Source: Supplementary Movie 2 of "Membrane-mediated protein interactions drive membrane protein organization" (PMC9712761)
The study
The authors use high-speed atomic force microscopy (HS-AFM) to film unlabelled membrane proteins in bilayers of controlled thickness. The protein is the E. coli water channel Aquaporin-Z (AqpZ), a tetramer, carrying the W14A mutation. It is reconstituted at very low lipid content as crystalline 2D arrays, placed sparsely on mica, and then lipid vesicles are added, which spread into a continuous bilayer and fuse with the arrays.

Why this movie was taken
It is an overview of arrays and surrounding membrane after bilayer formation, scanned at slightly increased imaging force. The added lipid is probably DOPC (C18), as in the accompanying experiment, but this is not stated for this movie. There is no fluorescence; colour shows height, brighter being higher. The regularly textured patches are AqpZ arrays. Single panel, 1 frame/s, 1 nm/pixel, clock in seconds (00 to 59), scale bar 50 nm, room temperature. Black margins are probably from frame alignment. The very bright white spots are not identified.

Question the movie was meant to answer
How does AqpZ behave in the arrays, at their edges and in the membrane between them over about a minute?

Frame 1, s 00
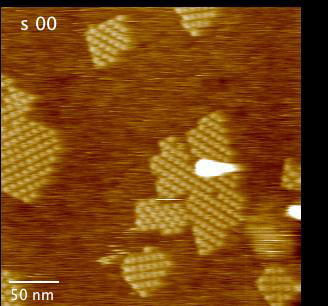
AqpZ is a tetramer in which each of the four subunits carries its own water pore, and here it sits in a continuous lipid bilayer on mica. Water flux is not measured. The question is how tetramers hold one another in place: packed tetramers share protein contacts and a little trapped lipid, while those at an edge have fewer neighbours and could escape into the bilayer or be captured from it. W14A may alter those contacts. AqpZ inserts both ways up in such reconstitutions (PMC12412613), so each resolved bump is probably one tetramer showing its taller face, with lower, opposite-facing neighbours between.

At the start, ordered and fluid phases coexist. Tetramers are locked into several compact arrays. In the central cluster the upper lobe, left lobe and lower body have parallel rows, while the lower-left block that touches them is rotated by roughly 15°, so it is probably a separate crystal that abuts without merging. Between arrays the lower membrane shows short streaks along the scan lines. In the authors' companion movie the bilayer is smooth before AqpZ spreads into it and streaky afterwards, so these are most likely free tetramers crossing faster than the tip can image them. The ragged right edge of the left array may mark exchange, but tip lag also blurs that side. Beside the cluster, one patch lacks a lattice and may be loosely held or mobile material. One frame cannot establish exchange.

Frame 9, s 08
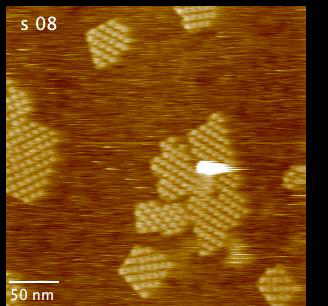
AqpZ tetramers are being exchanged at array boundaries while the crystal interiors hold still. The lower array fills the notch along its top by 2 s and adds a left point at 3 s, becoming a diamond. Some sites turn over from one frame to the next: the projecting corner on the left array's upper lobe is occupied at 0, 2 and 4 s, empty at 1 s and gone by 6 s, and the compact upper-left array holds an extra corner unit only at 1 s. The top-border array loses its downward tip by 4 s, the small right-border array loses a corner, and the top of the central cluster narrows. Gains on a left-facing side argue against tip lag as the whole explanation. Edge tetramers have fewer neighbours, so they probably detach and rebind more easily, while interior ones stay caged. A small vacancy in the central cluster persists, as expected if the surrounding lattice rarely opens. The free tetramers are not resolved, so their journeys are inferred.

The lattice-free patch behaves differently: it shrinks and draws toward the cluster's lower tip without crystallising. It may be mobile protein, but loose membrane or material pushed by the tip is equally possible; its loss cannot be counted as growth of the arrays.

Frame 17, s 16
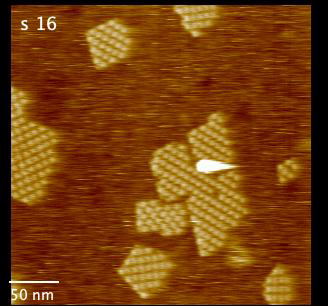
AqpZ exchange is reshaping array edges toward straighter facets, and the small arrays pay most. The lower-right array drops its side corners between 10 and 12 s, the right-border array wears down to about six resolved bumps by 15 s, and the left array's upper lobe erodes to a narrow neck. The central cluster's left lobe sheds a projection of about two units by 11 s and fills the step below it by 12 s, which rounds it off. Protruding tetramers probably have the fewest partners, so they leave first. Capture also restores lost sites: the top-border array's downward tip, lost earlier, is back by 12–13 s at the same place. Size alone does not decide survival, since the compact, straight-sided array at upper left barely changes.

The bright deposit on the central cluster shrinks from 8 s, and the rows just below it blur until about 10 s and are crisp again by 11 s. They had been crisp before, so loose material probably passed over an intact lattice. Those rows run from the left lobe into the lower body, which share one lattice. The rotated lower-left block stays distinct, and its seam with the body opens by 14 s, suggesting weaker contacts across mismatched rows.

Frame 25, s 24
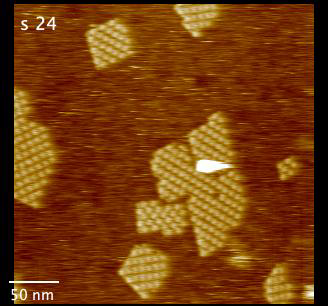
AqpZ tetramers are attaching and detaching reversibly at the same edge sites, so array outlines appear to be a running balance. The clearest case is the left array's upper-right corner: occupied at 19 s, vacant at 20 s, refilled by 21 s and empty again at 24 s. The row along that array's bottom edge behaves alike, extending at 19–20 s, receding at 21–22 s and back at 23 s. A corner tetramer probably has too few partners to stay long, yet free AqpZ nearby soon replaces it. The tip may hasten these escapes, and one frame per second could miss faster ones.

Other edges keep their changes longer. The lower array loses its right corner at 20 s and the central body blunts its right corner by 24 s, while the compact upper-left array holds a new lower-right corner from 22 s.

Smallness does not doom an assembly. The left array's upper lobe refills its neck by 19 s, and the right-border remnant persists almost unchanged, resolving into about six bumps in two rows of three, each probably a tetramer. Mutual contacts among even these few seem sufficient for several seconds. Lattice interiors hold, including the central vacancy.

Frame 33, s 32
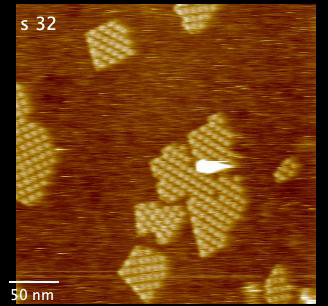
AqpZ edge sites are turning over at different rates, consistent with the number of partners each position offers. The lower array's left point is gone by 28 s, stays empty through 31 s and is refilled at 32 s. The top-border array's downward tip is lost by 26 s, back at 30–31 s and gone again a second later. The upper-left array's lower-right corner empties at 25 s and is filled again by 30 s. Refilling to the same outline suggests the lattice offers defined docking sites, though the incoming tetramers are not seen.

Other changes last. By 27 s the lower-left block has a new downward tip while its corner facing the central body has receded, and the left array has lost its lower tip; at 31 s the central left lobe loses its upper-left corner. The right-border remnant gains about two bumps at its lower left at 28 s and becomes elongated, so even this tiny assembly can capture tetramers.

The lattice-free patch largely fades beside the cluster as a similar one appears next to the lower-right array by 28 s. Mobile material may have relocated, but its identity remains unknown. Crystal interiors keep their rows.

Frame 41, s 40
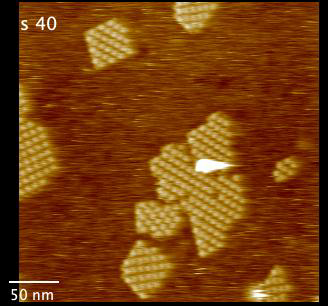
AqpZ is growing at some faces while dissolving at others, filling steps in some places and building projections in others, so no single edge shape is being approached. The central cluster's narrow top gains a right shoulder at 34 s and keeps it, and the top-border array broadens around its tip by 36–37 s. The lower-left block holds its downward tip through 38 s, then sheds it by 39 s as the adjoining notch closes, leaving a straighter edge, as expected if tetramers settle where they gain most partners. Over the same last seconds the central body adds units beside that block, whose facing corner recedes; a local transfer through the bilayer is possible, but no tetramer can be traced.

The lower array loses its left point again at 33 s, regains its right corner by 34 s and has an upward tip by 40 s. The left array's bottom row extends at 33 s and the bottom rows are gone by 35 s, showing that large crystals also erode. The right-border remnant keeps its enlarged, elongated form and interior rows hold, so exchange remains essentially an edge process. The lattice-free patch by the lower-right array flickers without crystallising.

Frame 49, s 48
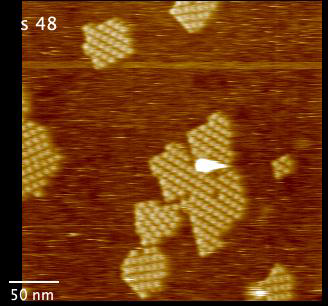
AqpZ tetramers are still trading places only at array edges, some changes smoothing an edge and others roughening it. Below the bright spot, the central body fills its notched right edge by 43 s and keeps it, and its left lobe sheds the lower-left bulge by 47 s, leaving a straighter side. That lobe also loses its top corner at 45–46 s while extending a little at the mouth of the cleft beside the upper lobe, then reverts by 47 s. The lower-left block grows a downward tip from 44 s, the left array regains its bottom row at 45 s, and the upper lobe holds a new top corner only at 46–47 s. The compact upper-left array projects a new corner from 46 s, then adds units along its left side. A few mutual contacts can probably hold a projection for seconds.

The lower array loses its right and upward points by 42 s, then rebuilds its upper right, almost meeting the block's tip. Their row directions still differ, so proximity has not made them one crystal.

The right-border remnant compacts to about six bumps by 43 s, then at 45 s the whole group shifts about 5 nm toward the central cluster with its pattern largely intact while the large arrays stay put. So few tetramers may be weakly anchored, though tip force could also move them. The central vacancy remains unfilled.

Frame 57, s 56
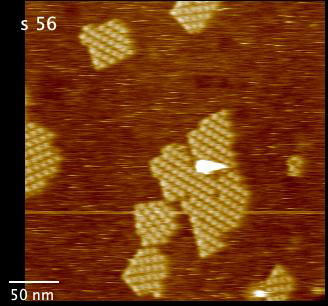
AqpZ arrays keep exchanging edge tetramers, and several of the resulting edges last for seconds. The upper lobe of the central cluster regains its top-right corner at 50 s, the site held briefly at 46–47 s, and this time keeps it through 56 s. The left array extends its upper-right corner by 50 s as its bottom row is lost again. The corner leaves a notch that stays open to 56 s even though filling it should offer extra partners. Supply, capture chance or lipid trapped in the notch may therefore matter as well as contact number.

The lower array loses its upper-left shoulder by 51 s, straightening that side, then adds a lower-right projection from about 53 s. The lower-left block sheds its upper-right corner by 55 s, widening the gap to the mismatched central body. The compact upper-left array builds a left-hand projection at 51 s and keeps it.

The right-border remnant behaves as a mobile cluster. At 50 s it shifts back about 5 nm away from the central cluster, its six-bump pattern largely intact. Between 55 and 56 s it loses its left side and becomes a smaller, poorly resolved group about 7 nm farther out. Detachment, rearrangement or displacement by the tip could each explain this second step. The larger lattices and the central vacancy remain unchanged.

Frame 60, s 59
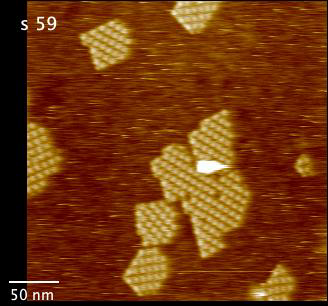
AqpZ arrays end the minute as they began: ordered crystals in a fluid bilayer, with tetramers still exchanging at their edges. The upper-left array loses a unit that had perched on its upper-left corner at 56 s, leaving a straight facet, and its lower-right corner goes in the same second. The left array's open notch also disappears by loss, because its upper-right overhang is gone by 57 s. The lower array sheds its lower-right projection at 57 s and settles into a near-hexagon. The central upper lobe loses its top-right corner at 57 s and regains it at 58 s. Loss is therefore what straightens most edges here, probably because protruding tetramers share the fewest contacts, yet the same kind of site can be refilled within a second.

The right-border group changes from a triangle to a curved strip, then to a rounded cluster, shifting outward by about 7 nm, roughly a tetramer's width. Its few members probably rearrange or exchange without dispersing, although tip force may contribute. Crystal rows and the central vacancy persist, so the vacancy went unfilled while edges turned over within seconds. Individual free tetramers were never resolved, leaving their paths inferred.

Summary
AqpZ tetramers, each with four water pores, sit in a lipid bilayer as two coexisting phases: ordered arrays and, most likely, fast free tetramers that supply and receive the arrays' edge members. Interior tetramers are caged by their neighbours. Edge tetramers have fewer contacts, so they probably escape and dock more easily.

The lower array became a diamond by 8 s, lost its left point at 28 s, regained it at 32 s, lost it again a second later and ended near-hexagonal. Edge exchange is reversible at fixed sites: a corner of the left array emptied, refilled and emptied again between 19 and 24 s, its bottom row was lost by 35 s, present at 45–49 s and lost again, and a corner of the central upper lobe was filled at 46–47 s, empty at 48–49 s, filled at 50–56 s, empty at 57 s and refilled at 58 s. The central body filled its notched right edge by 43 s. The lower-left block shrank on the side facing the central body and grew downward. The right-border array wore down to about six bumps by 15 s yet survived, changed size and moved, to 59 s. Crystal rows and one interior vacancy persisted throughout.

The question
The movie answers partly. For arrays and edges it is clear: interior rows are preserved while outlines change, and the corner cycles show both loss and gain. Many edge changes last only seconds, others tens of seconds; events faster than one frame are missed, and part of the left array's upper lobe passes out of view, so its shrinkage cannot all be counted as loss. For the membrane between arrays, the streaks are best read as diffusing AqpZ: in the authors' companion movie, protein-free bilayer is lower and smooth, and streakiness roughly doubles once AqpZ spreads into it. No single free tetramer can be followed, so speed and paths are not obtained. Contact energies and any effect of W14A cannot be obtained from this movie alone either. The raised imaging force may have hastened detachment; minimal-force imaging of AqpZ is reported to show unperturbed diffusion (PMC12412613).

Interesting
1. The right-border cluster lies roughly 20 nm farther from the central cluster at 59 s than at 48 s. It moved about 5 nm inward at 45 s and back at 50 s with its pattern largely intact, as if sliding as a unit, then stepped outward at 56 and 58 s while changing shape. The large arrays shifted by no more than about 1 nm at these steps. The displacement is certain; whether it drifts, rebuilds by exchange or is pushed by the tip is not. Faster scans at several forces and in reversed scan directions could separate these.

2. The lower-left block, rotated by roughly 15°, loses tetramers beside the central body, which gains nearby. Larger crystals may draw from smaller ones, or mismatched contacts may be weak. The shape changes are clear; transfer is a guess, though in a longer companion movie two smaller arrays vanish within ten minutes while a larger neighbour persists. Counting units across many matched and mismatched seams would test it.

3. The seam between the central cluster's upper and left lobes stays open apart from a brief gain at its mouth at 45–46 s, and the central vacancy never fills, while outer edges refill. The two lobes have parallel rows but are offset by up to about a quarter of a repeat, so a tetramer may not fit both sides; the vacancy may be hard to reach through the lattice. A similar vacancy outlasts many minutes of edge exchange in a companion movie. I am confident they persist, unsure why. Removing a tetramer from an interior and an edge site could test this.

